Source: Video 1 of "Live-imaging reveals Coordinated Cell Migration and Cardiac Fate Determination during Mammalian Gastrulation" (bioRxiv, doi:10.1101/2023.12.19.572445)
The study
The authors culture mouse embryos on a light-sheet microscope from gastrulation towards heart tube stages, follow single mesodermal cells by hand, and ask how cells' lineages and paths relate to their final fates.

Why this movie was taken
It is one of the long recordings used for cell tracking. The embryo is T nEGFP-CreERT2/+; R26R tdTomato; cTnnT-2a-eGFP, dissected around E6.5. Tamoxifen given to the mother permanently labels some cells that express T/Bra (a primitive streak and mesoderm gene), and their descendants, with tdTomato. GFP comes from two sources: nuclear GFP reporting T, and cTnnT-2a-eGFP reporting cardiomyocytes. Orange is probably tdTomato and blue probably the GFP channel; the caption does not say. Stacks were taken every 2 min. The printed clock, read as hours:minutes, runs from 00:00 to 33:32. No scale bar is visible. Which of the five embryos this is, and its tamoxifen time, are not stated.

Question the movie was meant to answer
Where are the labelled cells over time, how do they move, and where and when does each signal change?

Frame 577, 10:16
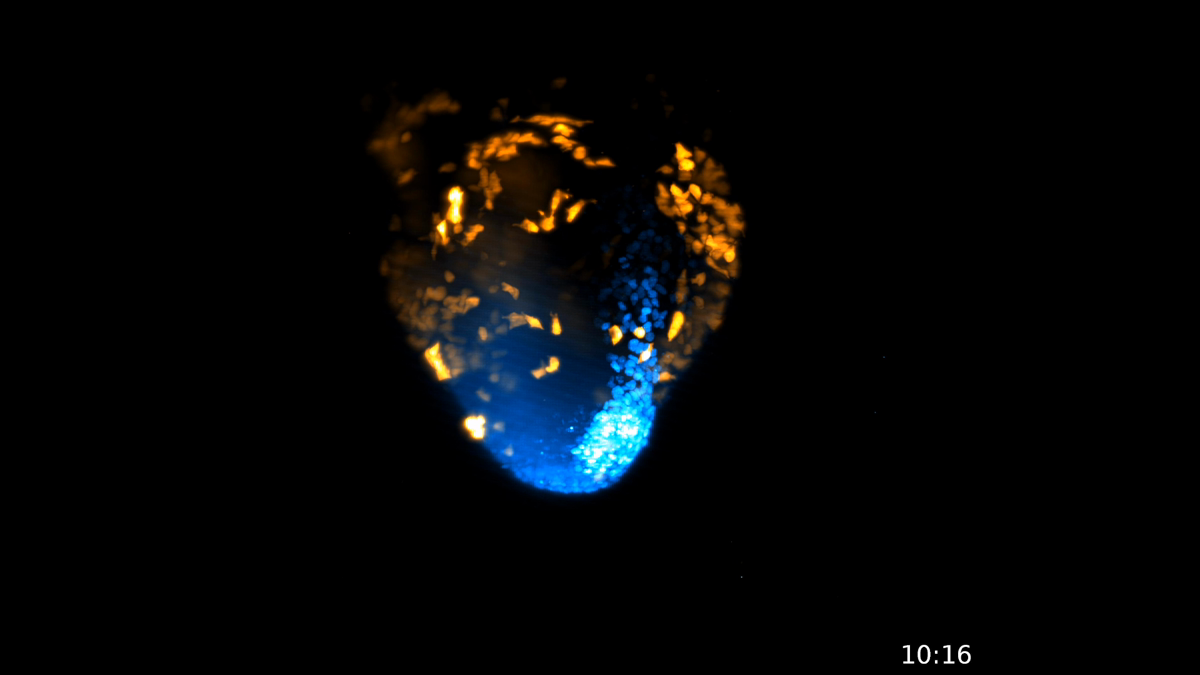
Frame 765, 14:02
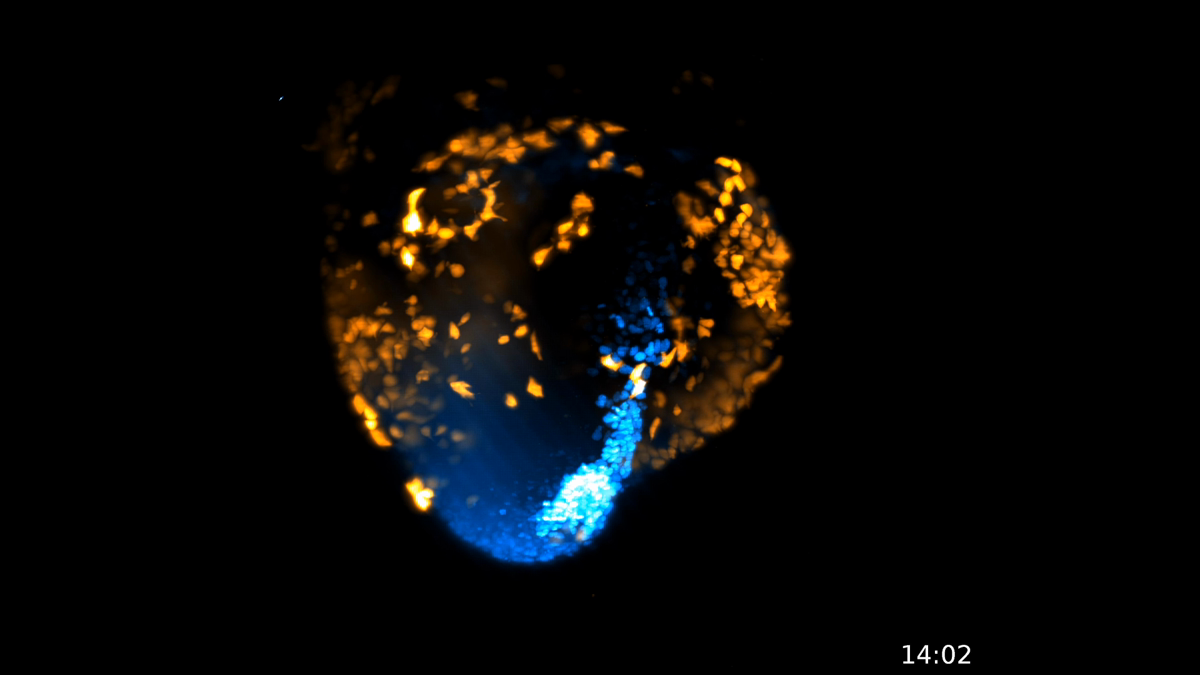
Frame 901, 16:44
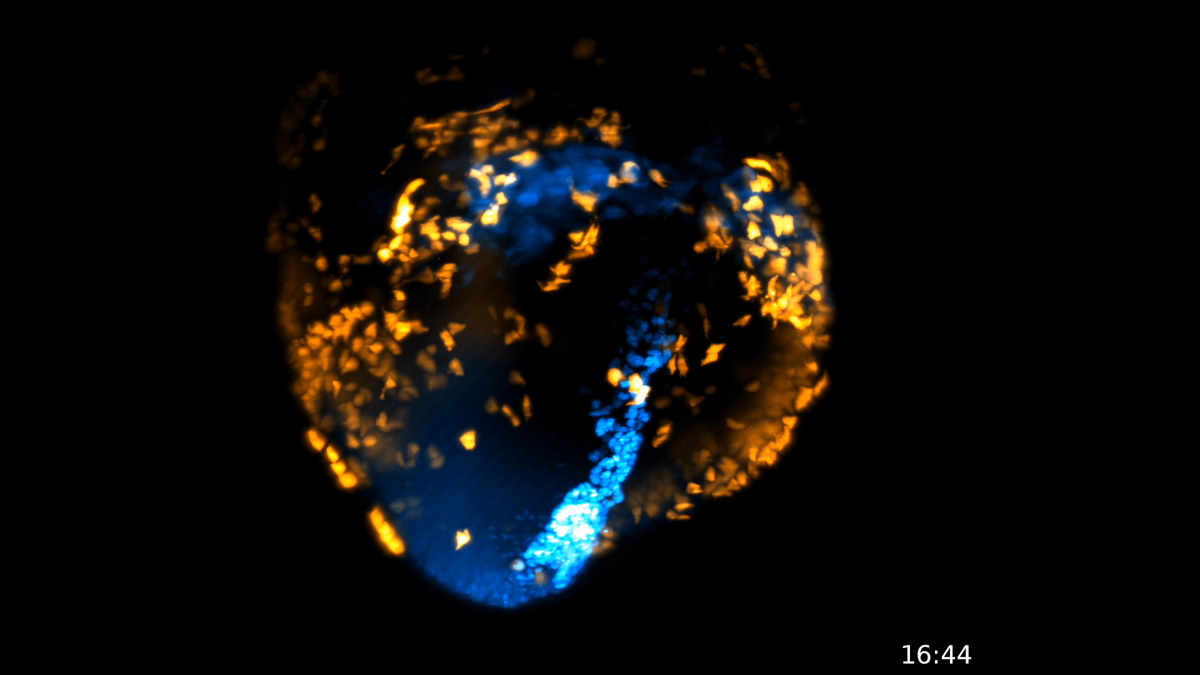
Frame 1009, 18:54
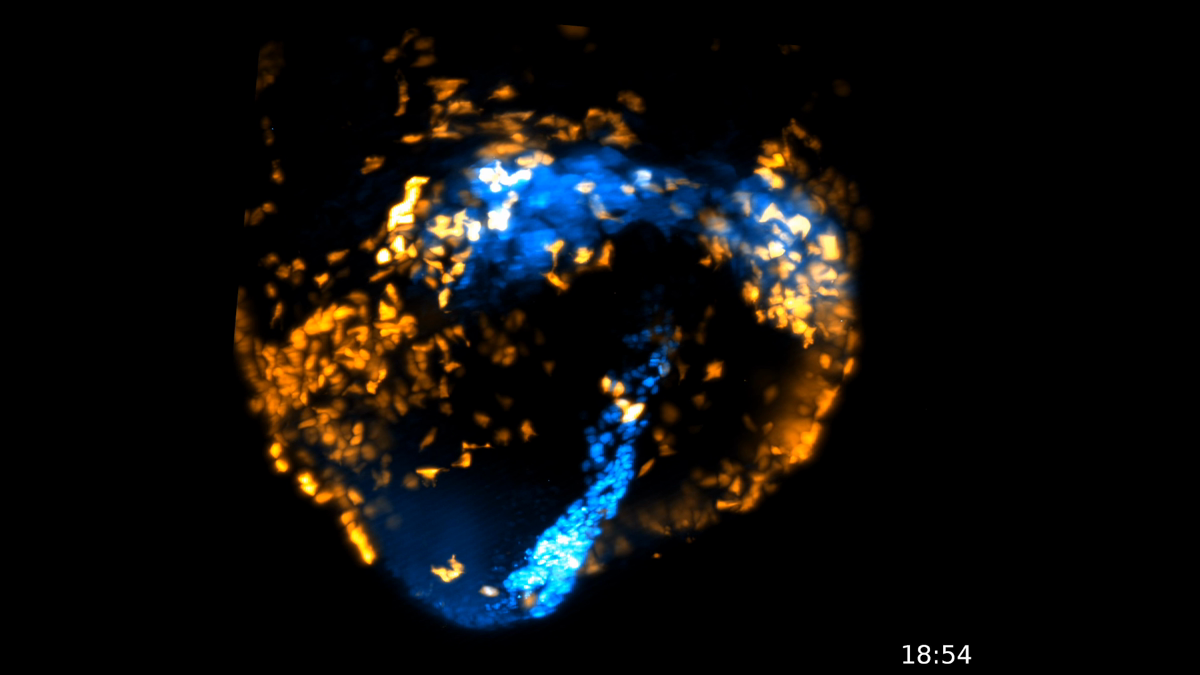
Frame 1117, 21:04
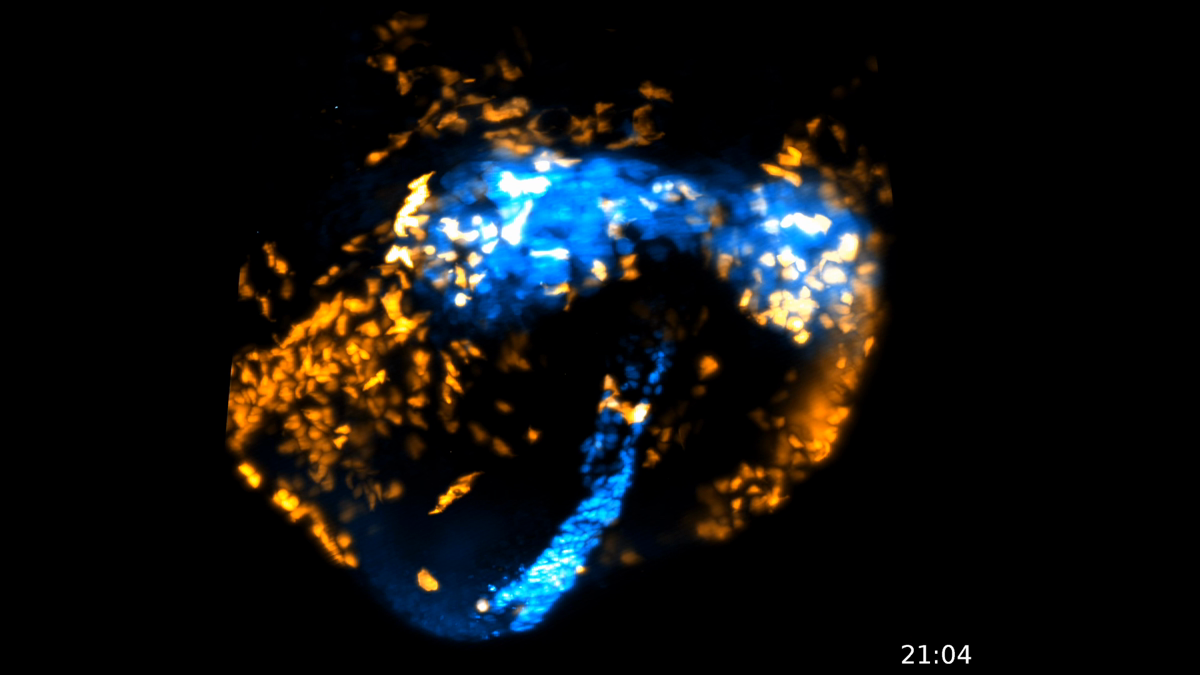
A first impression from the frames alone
A small labelled group keeps its place on the elongating midline for about 15 h, then dims sharply while nearby T nuclei remain. Seen: from 07:42 one or a few cells sit on the band, become two to three pale cells, appear linked by a process at 20:06-21:04 and compact by 23:00. They lose most of their brightness between 23:10 and 23:56, leaving a dim tdTomato patch nearby, while adjacent T-GFP nuclei stay visible. Known: tdTomato is permanent, and midline cells can intercalate with endoderm and later leave it. Inference: because the neighbours did not fade equally, a whole-volume focus change is a poor explanation. The group may have ingressed, been extruded or died, or it may be endoderm lying over the midline that moved away.

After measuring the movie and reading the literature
Midline cells fade from view with their neighbours
A few red-labelled cells on the embryo's midline dim sharply about 23 hours into the film, but the unlabelled green midline around them fades in a wave that passes the same place, so an imaging-access loss such as depth or shadow is likelier than the cells dying or leaving; without depth data the cause is inferred.

First, what could not be done: no z-stack or depth view of this region exists in the files, so depth, shadow and stack edge cannot be measured directly. Everything below concerns one labelled group in one embryo.

The reader saw a small pale group keep its place on the T-GFP midline for hours and then dim while nearby nuclei remained. The dimming is real: corrected for saturation, its tdTomato peak falls from 441 to 126 between frames 1210 and 1255, about 23:00 to 23:50. It overlaps GFP nuclei in projection. Its distance from the distal band tip is nearly steady from about frame 780; its identity before about 680 is uncertain.

The contrast with the neighbours does not hold. With every tdTomato pixel masked, unlabelled midline GFP fell below half in 10 of 10 usable rows, beginning at the heart end (frame 1213) and ending near the node (1399), Spearman 0.96. Rows just proximal to the group fade before it and rows just distal soon after. The nuclei that seemed spared are those reached later. Because tdTomato labelling is permanent, T shut-off cannot explain the loss of both colours. A faint remnant moving with the tissue for about three hours argues against death or departure, without excluding them.

I therefore favour a local loss of optical access. The published version of the study says heart cells moving dorsally became dimmer because of their z-position, and other imaging describes the crescent swinging inwards with the foregut at this stage. That folding moved this midline is inference.

Several measurements pull the other way. The front is stepped and a few rows break the order. Near frames 1300-1321 off-band tdTomato also drops, so later loss is not confined to the midline and a second pale cell's fading is no independent control. Edge sharpness does not fall, giving no sign of defocus. Most off-band cells at similar height dim later than the group. These leave the stack edge as a serious rival, although two of two resets in the film restore distal tissue and fail to restore the proximal midline.

Video 2 gives weak support for the same order, from the side, as the band leaves view. The group is visible in Figs 5S2 and 4K but is not tracked or discussed in the figures and passages opened.

Verdict: a real dimming, a mistaken contrast, probably an imaging limit. Raw stacks re-sliced along the midline from 20 h to 27 h would decide between depth, shadow and stack edge.

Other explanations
1. Stack or field edge (about 17%, raised because of the steps). FOR: the film shows such losses elsewhere. Distal band 3713 to 287 bright pixels over 1480-1534, back to 2793 at 1540 after a reset; wider tdTomato drop near 1300-1321. AGAINST: 2 of 2 resets restore distal band and off-band tdTomato but not the proximal midline: GFP 25 to 32, 31 to 32, 24 to 24 in y365-435 at 1411/1414; no recovery at 1534/1537. The group's remnant was unchanged (72, 75) at the first and no longer identifiable at the second. The opposite face is unchecked.
2. Something specific to the group: ingression, extrusion, death, overlying endoderm leaving (about 8%). AGAINST: unlabelled neighbours fade too; remnant stays; no debris seen at 3-frame sampling. No death or endoderm marker, so not excluded.
3. T reporter down-regulation as whole cause (about 2%): could shape the GFP order, cannot remove tdTomato. It could coincide with rival 2.
4. Bleaching, laser, display (about 1%): whole-frame red near flat.

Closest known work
PMC12170898 (opened), nearest: published version of this study. Same: tracked cells become dimmer because of z-position and are lost as they move dorsally; scattering named. Differs: heart-tube cells, not the midline group. What is left as new is only that this group's dimming in this film fits the same limit.
PMC5731822 (opened): mouse heart live imaging. Same: crescent swings inwards with foregut invagination; deep cells hard to identify, GFP hard to follow from about 200 um. Differs: two-photon, heart cells.
PMC4154294 and PMC10266736 (not opened, abstracts): node and notochord morphogenesis genes; no such tracing in the abstracts.

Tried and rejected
Whole-frame bleaching, laser or display change: near-flat red mean. T shut-off alone: tdTomato falls too. Saturation spill as the cause of the pale colour: no. Unmasked row fading as proof: set aside because rows included the group's own GFP; replaced by the masked test. Second pale cell as independent control: dropped, because off-band signal falls at the same time. Defocus: no sharpness change. Stack edge: disfavoured by two resets, not excluded.

